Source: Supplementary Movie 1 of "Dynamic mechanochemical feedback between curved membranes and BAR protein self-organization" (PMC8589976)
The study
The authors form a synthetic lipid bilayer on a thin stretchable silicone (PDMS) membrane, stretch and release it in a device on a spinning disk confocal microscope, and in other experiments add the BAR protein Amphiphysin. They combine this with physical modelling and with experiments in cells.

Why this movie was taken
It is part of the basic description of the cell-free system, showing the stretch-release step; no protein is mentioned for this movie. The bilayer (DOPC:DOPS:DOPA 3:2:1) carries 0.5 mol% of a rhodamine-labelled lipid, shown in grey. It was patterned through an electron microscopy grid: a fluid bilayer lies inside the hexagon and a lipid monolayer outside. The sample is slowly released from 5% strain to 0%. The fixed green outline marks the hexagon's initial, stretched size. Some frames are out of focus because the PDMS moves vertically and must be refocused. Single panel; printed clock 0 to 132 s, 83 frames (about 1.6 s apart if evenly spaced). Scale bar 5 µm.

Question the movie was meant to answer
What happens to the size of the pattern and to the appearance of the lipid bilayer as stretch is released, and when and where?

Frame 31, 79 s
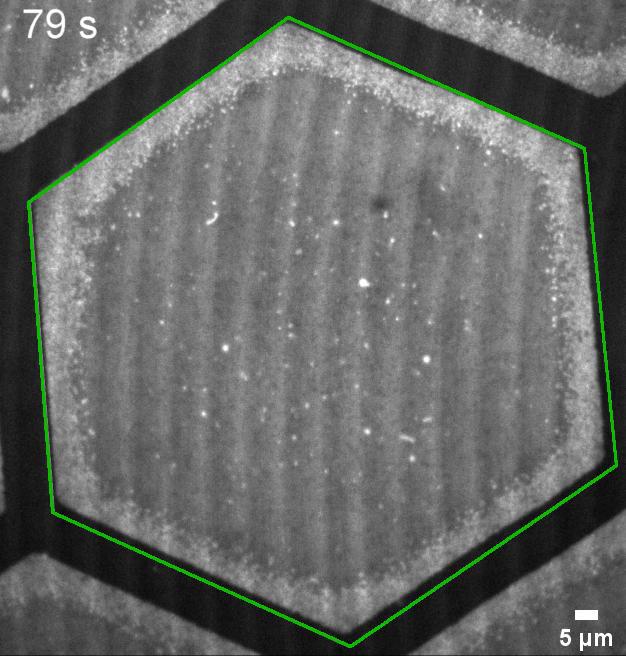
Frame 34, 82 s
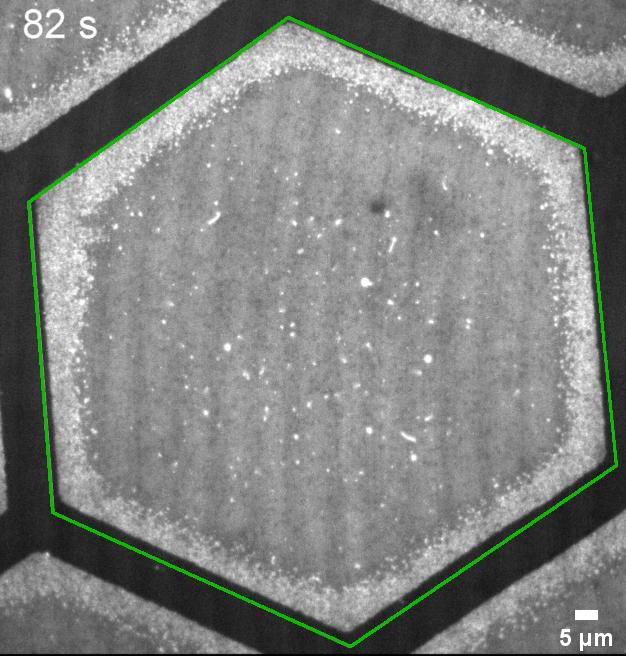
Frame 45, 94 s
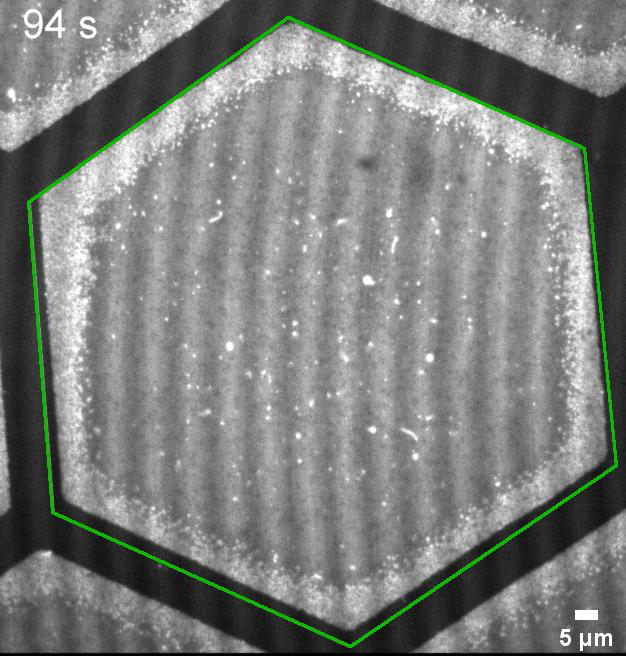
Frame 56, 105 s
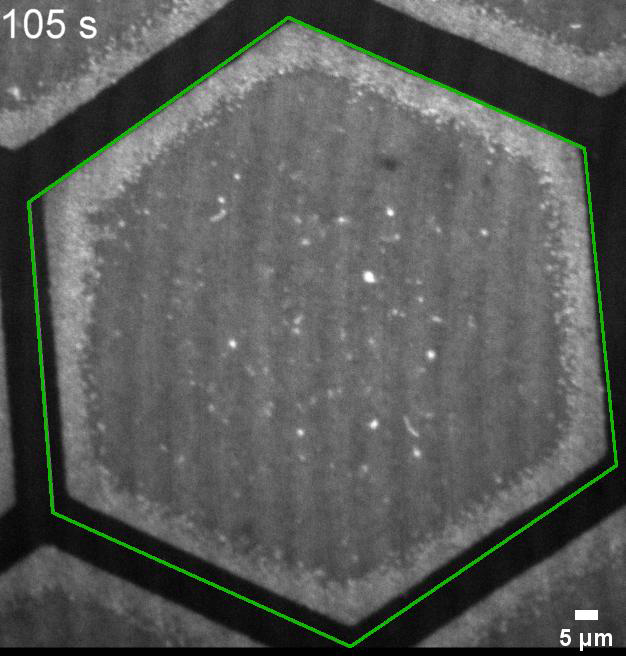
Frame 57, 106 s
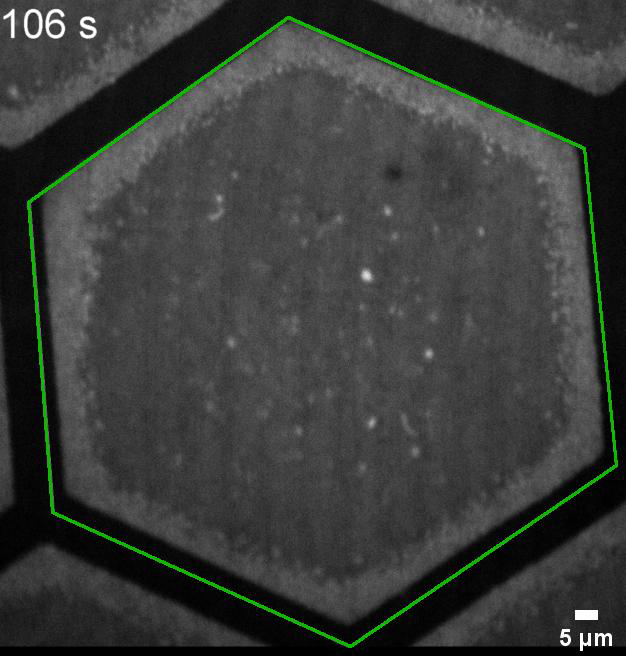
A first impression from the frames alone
A tube rounds up within about a second and stays compact through further release. Seen: a rod almost 4 µm long at 74 s is a compact bright body at 75 s and later, with a side lobe. It remains to 132 s while other sites become or remain tubes. Signal changes little on rounding, as the notes report. Established knowledge: low tension and osmotic or volume limits both affect whether stored membrane is a bud or a tube. Inference: tube and bud may be separated by a barrier that this site crossed abruptly, possibly aided by local water inflow, weaker adhesion or collapse of a coiled tube. What makes the event striking is that further tubes form elsewhere afterwards, so falling global tension alone does not select the shape.

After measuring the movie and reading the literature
A membrane tube snaps into a growing bud
While a stretched artificial membrane was being relaxed, one finger-like tube turned into a compact, probably bud-like body between two frames one second apart, kept the same foot, and then appeared to grow instead of becoming a tube again.

One tube in this movie became a compact body in one second. Of 32 elongated tracks in frames 20-56 it is the only one flagged that stayed compact in every later frame followed; no full match was found in five other movies, though the search was not exhaustive.

What could not be tested comes first. The picture is clipped at the event, there is no depth information and no water dye, so cause and barrier are inference.

What is seen: just right of centre a tube about 4 µm long in frames 22-26 is, one second later, a body nearly twice as wide. One end holds its place within about three pixels from frame 20 to 55, and the side lobe sits there, which suggests a retained base. Neighbours keep their shape and the frame difference is ordinary. Two neighbouring dots carry its identity across the dark frames.

Two corrections to the first reading. The body appears to grow by about a quarter in diameter by frames 50-55, without a neighbour measured as control. And 'signal changes little' cannot be measured: average clipped signal is higher after the event, but single frames overlap.

A bud holds more water than a tube of equal area, so gaining water at a fixed neck is the best account. An upright tube should look narrow. A coil should be bright; the body was dimmer than 20 of 21 and 16 of 21 other large objects in two unclipped frames, though 43 s later. Fusion with an unseen liposome remains possible.

Some results go against an abrupt, one-way switch as a rule. Movie 3's tube rounds over minutes with many reversals. In Movie 4 the one-second conversion loses about half its signal, and the tube that grows afterwards converted during an unreadable gap. Only about 0.9% shrinkage followed our event, against 2.6% before, so 'further release' was small.

The paper already reports that tubes shorten, widen and become spheres, and suggests fluid or membrane reorganization (Fig. 1d); its reply to reviewers gives 10-20 minutes. Earlier work in cells explains how area and volume select shape. Supplementary Fig. 2 was unavailable and Figs 2-4 unopened. What is left as new is one fast conversion during release: a real case of a known transition.

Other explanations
1. Tube stands upright. Against: body wider than the tube (8-9 against about 5 px), lasts, looks larger later. For: brief compact episodes in Movies 2-4 may be tilting, and the Movie 4 one-second case, which lost half its signal, may be this or partial loss of the tube. About 7% here.
2. Coil or fold. Against: flat-topped and dimmer than most large objects in frames 68-69. For: clipping hides the inside at frame 27, and 5 of 21 objects in frame 69 were dimmer. About 8%.
3. Fusion with a liposome or bud. For: would be sudden; clipped signal averages 23% higher, with overlap. Against: no incoming object seen and the adjacent dot remains. About 8%, not excluded.
4. Scission and replacement. Against: same foot across the event, no clear signal loss. About 1%.
5. Focus, display or splice artefact. Against: neighbours keep shape, adjacent-frame difference 26-27 is ordinary (9.2), clock advances 1 s. About 1% for the shape change; a larger share of the later growth could be focus or gain.

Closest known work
Nearest opened: PMC8589976 (source): same system, outcome and proposed fluid or membrane cause, but slow, progressive and after release. Left as new: one conversion within about 1 s, during release, with apparent later growth.
PMC4490354 (opened): in cells, tubes store area, caps store volume, necked spheres store both, and existing invaginations act as seeds. Same shape logic; no single tube converting in one second in the passages read.
PMC8785185 (opened): vesicles become prolate abruptly above an osmotic threshold; abrupt in pressure, not time, and the opposite direction.
PMC13217610 (opened): bilamellar regions retract into tubes on cooling; different driver and direction.
Staykova and Stone, PRL 2013, cited in the review file, is probably the underlying theory; not found in the searches and not read.

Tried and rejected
First census gave no output. The rerun flagged 5 of 32 elongated tracks (main 20-56), 2 of 55 (main 71-83), 19 of 44 (Movie 2), 42 of 79 (Movie 3, only 25 printed). It mixes tilting and tracking errors and is not a count of conversions. Two printed Movie 3 tracks were compact in 100% of later frames: (186,40), already compact in the frames viewed and near the border, and (201,201), not viewed, with 31% lower signal. Main (221,334) fluctuates and a tube is seen there later; Movie 2 (320,326) is a branching pair. Membrane area from signal over bilayer was dropped: the ratio rises as frames dim, so the display has an offset. A check rows after frame 70 follow another object.

